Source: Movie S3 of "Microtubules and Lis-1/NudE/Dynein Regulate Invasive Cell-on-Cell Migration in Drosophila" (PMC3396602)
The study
Border cells are a small group of cells that arise in the anterior follicular epithelium of the Drosophila egg chamber and move as a cluster between the giant germ-line nurse cells toward the oocyte. The authors perturb microtubules and their regulators, using drugs and genetics, and film the cells in cultured egg chambers.

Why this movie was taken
It is a drug-treatment example, with 2 µM nocodazole (depolymerises microtubules) present from the onset of imaging; a separate movie shows the control. Genotype slboGal4, UAS-10×GFP/+. Top panel: projected GFP from all confocal sections (green; slbo-Gal4 drives it in the border cells), overlaid with the central section of the membrane dye FM4-64 (red). Bottom panel: GFP alone (white). Only the anterior part of the egg chamber is shown; anterior is left, the oocyte is off the image to the right. Confocal sections 3 µm apart. Printed clock runs 0.0 to 63.0 min over 36 frames, about 1.8 min apart. No scale bar.

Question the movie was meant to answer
How do the border cell cluster and its cellular extensions behave over time in the presence of nocodazole?

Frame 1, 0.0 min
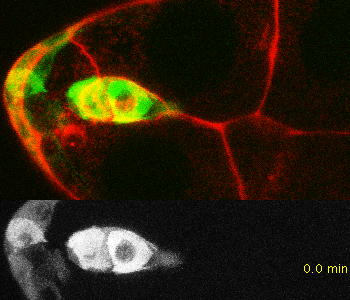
Border cells leave the anterior follicular epithelium as a cohesive group and squeeze between nurse cells toward the oocyte. From other work, the outer cells carry two central polar cells, guidance signals reach the cluster through the receptor tyrosine kinases PVR and EGFR, and Rac-driven actin protrusions at the front grip the nurse cells through E-cadherin. Microtubules could contribute by positioning nuclei, delivering membrane and regulators, or limiting where and how long protrusions persist; nocodazole tests that contribution.

Here the cluster has already delaminated: a gap separates its rounded rear from the GFP-expressing follicle cells still at the anterior tip, so the movie will test migration rather than detachment. The cluster is polarised, with a large, bright leading cell whose nucleus shows as a dimmer disc, and a front that tapers into one short extension. That extension enters the FM4-64-labelled boundary where nurse cells meet, the route ahead. Its GFP is weak, probably because it is thin or belongs to a lower-expressing cell behind the bright leader. Since nocodazole is present only from the onset of imaging, this shape was probably largely established with microtubules intact and serves as the starting point.

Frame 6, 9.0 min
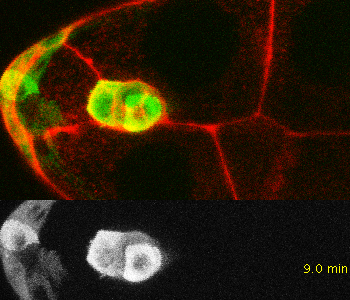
The cluster keeps advancing while it draws in its front extension and rounds up, so it still generates forward traction in the first minutes of nocodazole. The rear moves farther toward the oocyte than the leader's front does, and the group shortens into a compact body. This suggests that rear contraction and traction at nurse-cell contacts are carrying the cluster over its own front.

The weak extension shrinks by about 3.6 min. The bright leader briefly forms a blunt point at 5.4 min, then rounds, leaving only a faint trace of GFP ahead. Meanwhile a dimmer cell becomes visible along the leader's flank, supporting the idea that it, not the leader, owned the extension; the cells are shifting relative to one another.

Retraction could be part of the normal protrusion cycle. Alternatively, microtubule loss may be raising Rho–myosin contractility, as in other cells. Microtubules are not labelled, so how far they have depolymerised is unknown.

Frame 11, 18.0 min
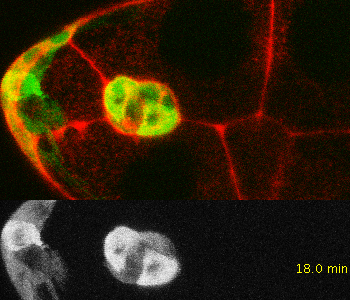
The cluster keeps moving toward the oocyte without rebuilding a front extension, so traction persists while protrusion stays limited to the leader's body. Its body advances by about one seventh of a cluster length in 9 min, in small, fairly even steps. Little of this is carried by the whole tissue: the anterior follicle cells and the farther nurse-cell junction shift only slightly. The junction just ahead moves forward more than they do, perhaps pushed by the cluster or relaxing after the earlier retraction, so the gap to it closes only a little. That gap therefore underestimates the migration.

Meanwhile the cells rearrange. The bright rear cell bulges outward at one flank, and from about 12.6 min a band of weakly GFP-positive cells opens between it and the leader. These could be the polar cells, where slbo-Gal4 drives less GFP, or low-expressing border cells turning into view. The leader changes from round to a blunt wedge whose tip meets the nurse-cell boundary, and its nucleus stays well behind that tip.

The cells remain in contact, so cohesion survives. The lack of an extension now outlasts the initial retraction, which fits impaired protrusion, but a quiet phase with normal shuffling is also possible.

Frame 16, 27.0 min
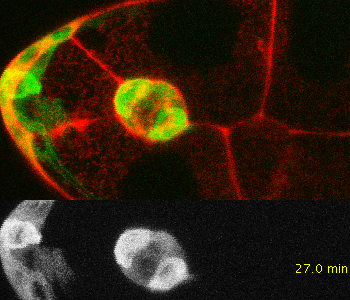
The cluster is in its slowest stretch so far, yet it still moves toward the oocyte, and only at the end does its leader regain a narrow protrusion. Front and rear advance by similar amounts, about one eighth of a cluster length, so the group moves as a unit. The farther nurse-cell junction and the anterior follicle cells rock slightly but end almost where they began, so nearly all of this is the cluster's own movement; the junction just ahead is displaced forward by about a third as much. Behind the cluster, the nurse-cell boundary lengthens as it moves on.

The leader keeps a blunt point at the nurse-cell boundary, then at 27.0 min a short, faint GFP-positive spike extends from it into that boundary. Protrusive actin assembly is therefore probably still possible and still directed forward, though a single frame cannot show whether the spike will grow or persist.

The cells also pack more evenly: the notch between the rear cell and its neighbour fills, and the weakly GFP-positive region becomes central, enclosed by brighter cells. That position strengthens the polar-cell interpretation, without proving it. Cohesion and rearrangement thus continue in nocodazole.

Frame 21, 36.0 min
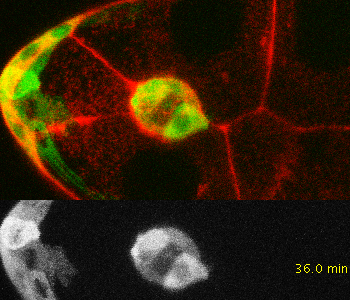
The cluster speeds up moderately: its leader builds a real front protrusion and the body follows. Front and rear both advance by roughly a fifth of a cluster length, against an eighth in the previous 9 min, while the nurse-cell junctions ahead stay almost still, so the cluster closes about half of its gap to the nearer one.

The first spike shrinks by 28.8 min, then a thin one reappears, broadens into a cone by 32.4 min and is longest at 34.2 min, when the whole cluster stretches and its rear slips back slightly. By 36.0 min the leader has shortened to a blunt point and the rear has come forward again, as expected if front adhesion and actomyosin contraction pull the body along. Brief small spikes at the rear flank may be side protrusions or retraction fibres.

This weakens the idea that nocodazole simply blocks protrusion: directed extension, presumably actin-driven, still occurs. This one stays short and brief. In the paper's untreated movie the front extension is typically about twice as long and rarely disappears, so maintenance of protrusion may be reduced here, though that compares one cluster with one.

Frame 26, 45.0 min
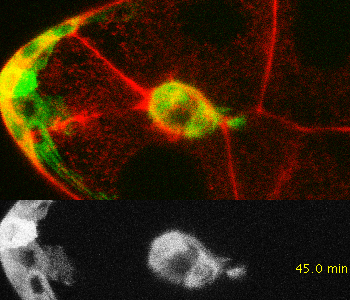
The cluster rebuilds a front extension about as long as the one it began with and pulls its rear forward, so protrusion and traction both persist 45 min into nocodazole. A faint extension appears by about 39.6 min and lengthens along the nurse-cell boundary. By 43.2 min it has passed the nurse-cell junction ahead, and at 45.0 min it is forked, with a thin short branch and a longer one ending in a bright bulb beyond the junction.

The neck is dim but still holds GFP well above background, so the bulb is most likely continuous with the cell: the neck is probably thin where nurse cells squeeze it, while cytoplasm fills the wider tip.

The rear creeps forward from 37.8 min, then makes its largest step at 45.0 min as the body shortens, consistent with contraction against a front anchor. FM4-64-rich nurse-cell membranes meet behind it. The leader's nucleus stays in the body, and the weakly GFP-positive cells remain central. Calling extension short and brief thus no longer fits: this one lasts over 5 min. Its shape is not distinctive of microtubule loss, because the untreated cluster also makes a neck with a swollen tip and a splayed end (about 31 to 34 min in that movie); confinement between nurse cells is the simpler explanation.

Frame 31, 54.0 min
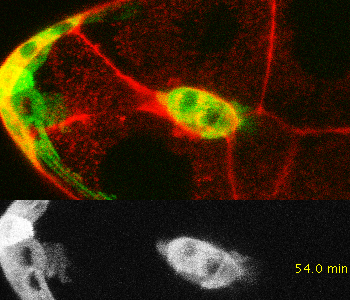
The cluster cashes in its forked extension: traction carries its body across the nurse-cell junction that the extension had already passed. Both branches lengthen at 46.8 min, the longer one thickening and nearly reaching the next junction. Its neck is now GFP-filled, so the bright bulb was most likely the cell's own tip, not a pinched-off fragment. It shortens by 48.6 min and is a blunt point by 50.4 min, while the second branch persists as a faint patch.

The body stretches into an oval as its front advances while the rear lags, then most of the rear follows by 54.0 min, leaving a short tail between nurse-cell membranes. The next junction barely moves overall, so this is real migration. A diffuse, weak GFP veil at the front may be a thin new protrusion.

Inside, a GFP-dim nucleus becomes distinct in the rear cell, and the weakly GFP-positive centre shrinks to a nucleus-like oval. The cells are still rearranging, which makes the polar-cell identification less secure.

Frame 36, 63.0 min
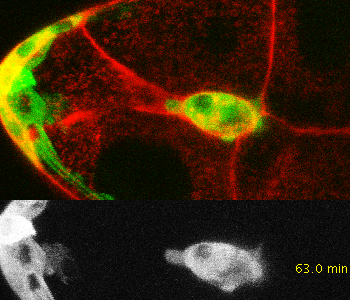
The cluster ends the hour still migrating: its body reaches and presses against the next nurse-cell junction, which itself shifts little. The front veil sharpens into a thin spike along the boundary beyond that junction by 57.6 min, about as long as the forked extension was, then mostly withdraws by 59.4 min, leaving a blunt front with short flank spikes. Most of the rear of the body comes forward afterwards, at 61.2 min, again consistent with protrusion, anchoring and contraction.

The tail is now a rounded, GFP-filled knob joined to the rear cell by a neck. It stays nearly in place relative to the nurse cells until 59.4 min; a slight backward step at 57.6 min is shared by the surrounding tissue. It then trails as the body pulls ahead. A nurse-cell attachment may hold it, with the closing boundary squeezing the neck. Raised Rho–myosin contractility after microtubule loss could instead inflate a bleb, as nocodazole-treated T cells often move by blebbing (PMC2808253), but its persistence for over 7 min is long for a typical one.

Nocodazole therefore leaves directed protrusion, traction and cohesion working here. The untreated cluster in the paper's control movie trails pointed tails rather than a rounded knob, so the knob may be unusual, but one cluster each cannot settle that.

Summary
Border cells migrate as a cohesive cluster: front cells extend actin-based protrusions between nurse cells, grip them and pull the group forward. In nocodazole, this cluster starts detached and polarised, with a short front extension (0 min). It advances as it retracts that extension and rounds up (by 9 min), then keeps moving with a blunt front while its cells rearrange (9–27 min), slowest from 18 to 27 min. From about 30 min it makes a brief front cone and pulls up its rear. A longer-lived, forked extension crosses the nurse-cell junction ahead by 45 min, and the body follows by 54 min. By 63 min the body presses against the next junction, with a GFP-filled knob trailing behind. Net body movement is about one and a quarter cluster lengths, almost none of it explained by tissue shift, and the pace varies only about twofold. Repeated extension followed by rear advance fits front anchoring plus actomyosin contraction, but neither actin, myosin nor adhesion was imaged, and the cluster also advances while no extension is visible.

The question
In nocodazole the cluster keeps moving toward the oocyte and stays together. Its front extensions are essentially absent from about 7 to 25 min, but return, lengthen, fork and retract between 27 and 60 min. The frames at 0, 18, 36, 45 and 63 min show this sequence. The paper's untreated movie gives a baseline: that cluster covers roughly one and a half of its lengths in the same 63 min, and a front extension longer than about a tenth of the cluster is present in over 90% of its frames, against about 25–30% here. The simplest reading is that nocodazole leaves migration near normal but makes front extensions less persistent. By contrast, the cytochalasin D cluster loses its long extension and moves only about a fifth of its length in 35 min, so migration depends far more on actin. The answer is still partial: these are single clusters at perhaps different stages, and because microtubules were not labelled, persistent migration could also reflect incomplete or delayed depolymerisation.

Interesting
1. Extension persistence, more than speed or shape, is what sets this cluster apart. The neck and bulb at 45 min have counterparts in the untreated cluster, so squeezing between nurse cells probably explains them. Microtubules may instead stabilise extensions once formed, or this cluster may simply have had a quiet phase, as the untreated one briefly does near 42 min. Confidence is moderate that persistence differs between these movies, low that the drug causes it. Measure extension lifetimes in many clusters, with microtubules labelled.

2. The rear knob persists from about 54 to 63 min on a narrow neck; the untreated cluster shows only pointed tails. It could be an adherent tail that fails to release, or a contractility-driven bulge, since microtubule loss can activate Rho through released GEF-H1 in other cells (PMC7399486). I moderately favour adhesion because it lags behind the body. Image myosin and E-cadherin, and try a Rho-kinase inhibitor or laser-cut the neck.

3. The cells change arrangement, and the bright leader of 0 min is no longer distinct at 63 min. Untreated border cells are known to exchange positions during migration (PMC5382290), so this need not be a drug effect, and projection overlap, uneven GFP and fading GFP could mimic it. Confidence is low to moderate. Track nuclei in 3D alongside a polar-cell marker, with and without nocodazole.

